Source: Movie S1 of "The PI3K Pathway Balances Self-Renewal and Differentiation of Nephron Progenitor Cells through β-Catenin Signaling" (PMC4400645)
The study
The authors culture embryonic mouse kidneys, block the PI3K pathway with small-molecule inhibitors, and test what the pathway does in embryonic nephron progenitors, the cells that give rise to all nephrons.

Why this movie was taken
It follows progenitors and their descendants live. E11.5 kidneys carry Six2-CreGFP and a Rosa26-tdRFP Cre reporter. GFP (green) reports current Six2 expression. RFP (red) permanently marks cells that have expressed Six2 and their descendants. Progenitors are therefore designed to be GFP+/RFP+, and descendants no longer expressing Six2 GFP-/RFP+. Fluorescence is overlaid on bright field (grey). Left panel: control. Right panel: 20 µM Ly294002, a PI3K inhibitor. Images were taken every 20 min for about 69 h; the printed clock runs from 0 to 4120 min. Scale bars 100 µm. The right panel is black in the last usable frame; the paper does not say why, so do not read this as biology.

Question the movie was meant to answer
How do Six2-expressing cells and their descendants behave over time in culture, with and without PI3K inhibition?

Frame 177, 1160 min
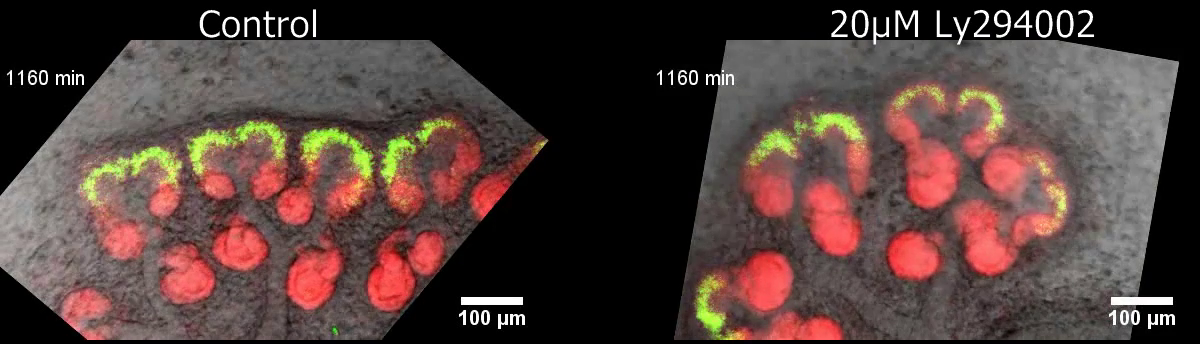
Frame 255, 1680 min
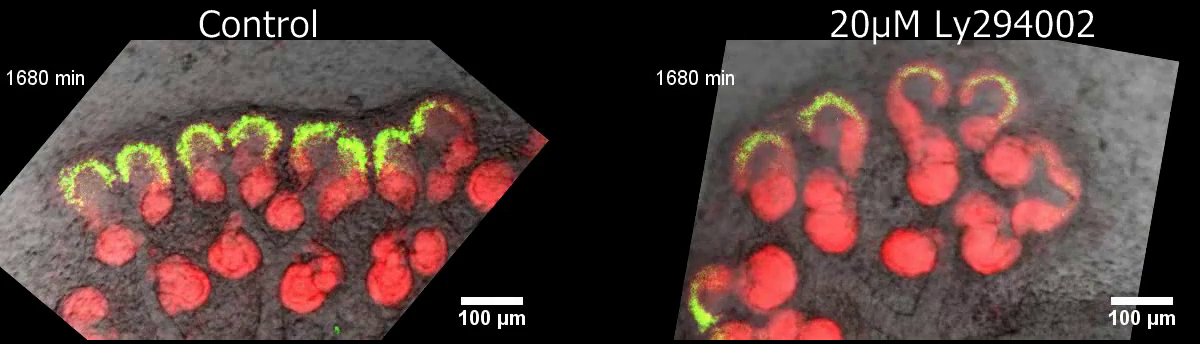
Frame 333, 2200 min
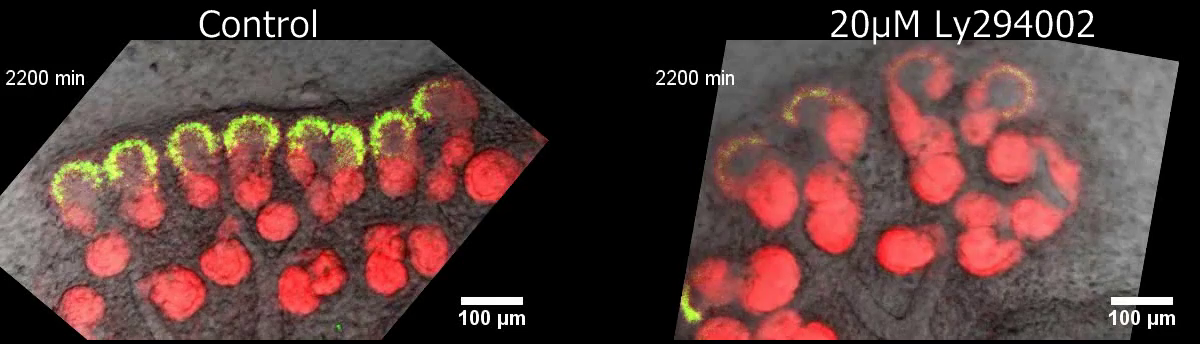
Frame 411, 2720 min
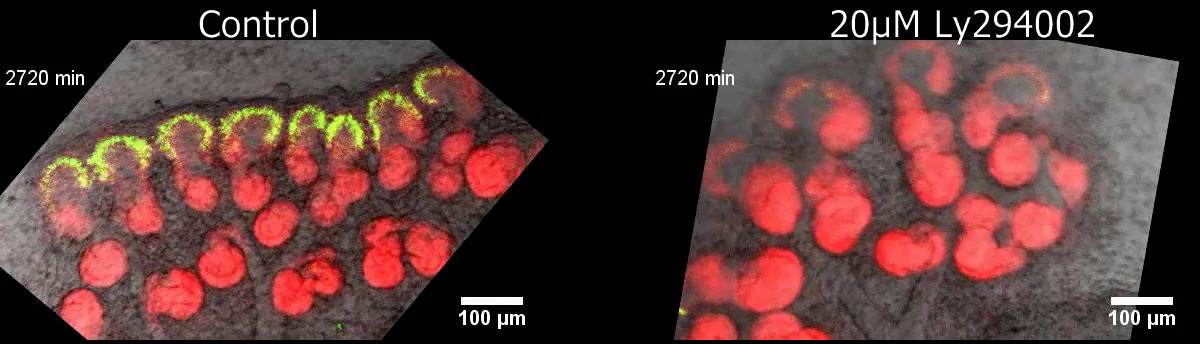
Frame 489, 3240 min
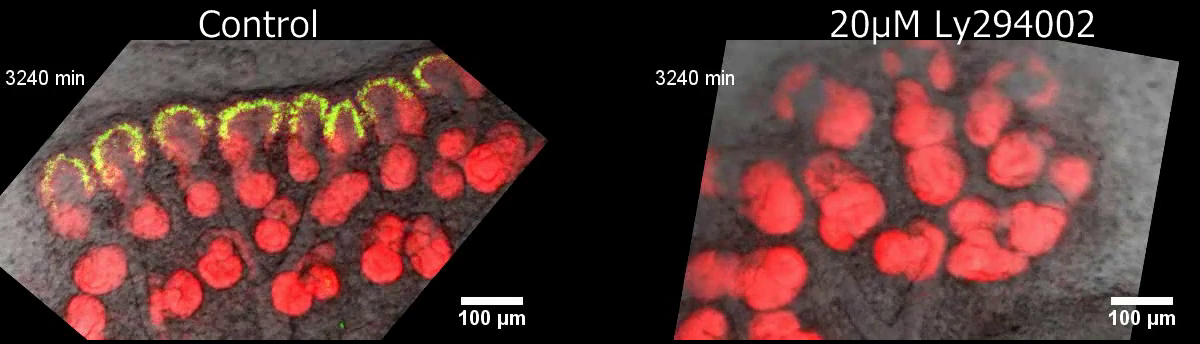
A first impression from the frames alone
Inhibited caps may be running the normal end-of-nephrogenesis programme early. Frames: with Ly294002, caps around existing tips lose GFP while their rims stay RFP+, tips stop visibly splitting, and former cap cells condense beside or over the tip. Control caps also thin late but keep GFP. Established: in mouse, nephron formation normally ends shortly after birth, when remaining progenitors commit together around tips that have stopped branching. Inference: PI3K inhibition may bring this terminal wave forward rather than create an abnormal fate. That would make PI3K activity a candidate input to the timer that ends nephron formation.

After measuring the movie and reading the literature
Blocking PI3K uses up kidney progenitors early
In one filmed kidney with PI3K blocked, the stem-like cells in all six caps counted switched off their progenitor marker, as the source paper already reports; whether this is the normal shutdown that ends nephron formation around birth was not tested.

The deciding test, comparing inhibited caps with perinatal caps, cannot be run on these movies. What follows is therefore narrow.

In a growing mouse kidney each branch tip wears a cap of Six2-expressing progenitors that must both renew and supply new nephrons. The first reader saw caps under PI3K inhibition lose their Six2 reporter while keeping the lineage mark, and suggested that they run the normal end-of-nephrogenesis programme early.

The loss is real in the one treated field shown. All six cap boxes reach zero green, four of them in good view, while all four control boxes still hold green near the end. Treated green area halves by about 1600 min and is gone by 2933 min. Lineage-marked red area rises in three of three rims as green disappears. The rest is weaker. Only one of six caps visibly condenses on its tip; the two left rims fade while leaving view. The right cap goes first, but exact end times are unreliable because caps drift. Three of four control boxes also lose green, in part by moving out. Later tip splitting is zero of about five treated against one of about eight control tips, too few to show arrest. In another movie the treated ureteric tree does stop expanding and thins, though endpoint counts match until frame 210.

The source paper already reports the core. It describes rapid exhaustion of progenitors into GFP-/RFP+ structures and plots GFP+ populations rising to 30 h, then collapsing. It adds raised induction markers, dependence on beta-catenin and little death among SIX2+ cells.

Is it the normal terminal programme? The movie cannot tell: any trigger that commits the whole cap would look the same. One resemblance stands. Normal caps at P2 express induction-associated genes while still expressing Six2 and Cited1, and inhibited caps show a similar mixture with Osr1 reduced. But nephrons per tip are about two in both conditions at 96 h (my reading of bars), and the structures are oversized and amorphous. Fusion could hide a burst, so this leans against the idea without excluding it. The classic accounts of cessation were closed to me. Later work makes Wnt perception the tipping point at cessation and links Tsc1 dosage to its timing, without raised phospho-S6; this makes a PI3K input conceivable but does not test it.

Verdict: the core observation is confirmed and already published. The early-cessation reading is an untested analogy at about 10%.

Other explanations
1. Normal terminal programme brought forward (first reader). The needed tests (perinatal versus treated cap profiles, washout, phospho-Akt/S6 through cessation) cannot be run on these data. For: a partial marker match. P2 caps co-express induction-associated genes with Six2 and still express Cited1; Osr1 and other cap markers change between P0 and P4. LY caps keep Six2/Cited1, raise induction genes and lower Osr1. Against: about 39 nephrons on 20 tips with LY and 93 on 44 in control at 96 h, roughly 2 per tip in both (n=6 kidneys each, my reading of bars), and no clear excess of GFP-/RFP+ structures by 48 h, about 71-77 LY versus 65-79 control. Structures are amorphous and JAG1+ patches about 6-fold larger. Weakness of this argument: fused structures would be undercounted, so a burst could be hidden. About 10%.
2. Indirect effect of ureteric-bud failure. For: in mmc3 LY reporter-positive area plateaus near 48,900 px and falls to 43,944 while control reaches 70,639; median width falls 26 to 18.1 px versus 26.7 to 24.2. Against: endpoint counts match until frame 210 (28 and 29), and the authors say caps thin at 24 h with branching unaffected (data not shown). The tree is seen through a beta-catenin reporter that the drug may alter. Contributor about 35%; sole cause about 10%.
3. Death of cap cells as main cause. Against: RFP area rises in 3 of 3 rims; apoptosis mainly outside SIX2+ cells. For: left rims fade. About 5%.
4. Bleaching, focus or display as main cause. Against: control keeps GFP by the same measure. Below 3%; it does affect edge caps.
5. Control late thinning as ageing: not separable from crop, bleaching or culture.

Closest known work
Nearest: PMC4400645 (opened, the source): same observation, read as premature differentiation; the only thing left over is the untested comparison with perinatal cessation.
PMC8566581 (passages opened): Tsc1-hemizygous progenitors delay cessation; older niches perceive more Wnt and exit together. Same logic; but phospho-S6 was not elevated in hemizygotes, earlier work argued for mTORC1 independence, and the passages read do not test PI3K.
PMC3065427 (passages opened): profiles the normal terminal wave; no PI3K manipulation in the passages read.
PMC6329821 (passages opened): Lin28b/let-7 sets duration, possibly via Igf2/H19.
PMC8180252 (passages opened): excess GDNF prolongs nephrogenesis; cites the source.
PMC6281319 (opening only): Wnt11 loss exhausts progenitors early.
PMC8569166 (opening only): preterm delivery brings premature cessation.
PMC6186757 and PMC2075093 (cessation topology and morphology): not in the open collection.

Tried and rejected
Bleaching or focus as the cause of treated GFP loss: rejected because control keeps GFP under the same threshold. Exact per-cap end times from static boxes: withdrawn, since caps drift out of the boxes and faint yellow outlasts the threshold (checks against 12). Automatic tip counts in mmc3 (9 and 9 at start; 28 and 29 at frame 210; 58 and 43 at frame 440, control and LY): weak guide, since endpoints also fall on nephron-like GFP and cut edges. Red brightness as a fate measure: rejected for saturation. Control thinning as ageing: confounded. Nephrons per tip at normal cessation: not checked, sources closed.

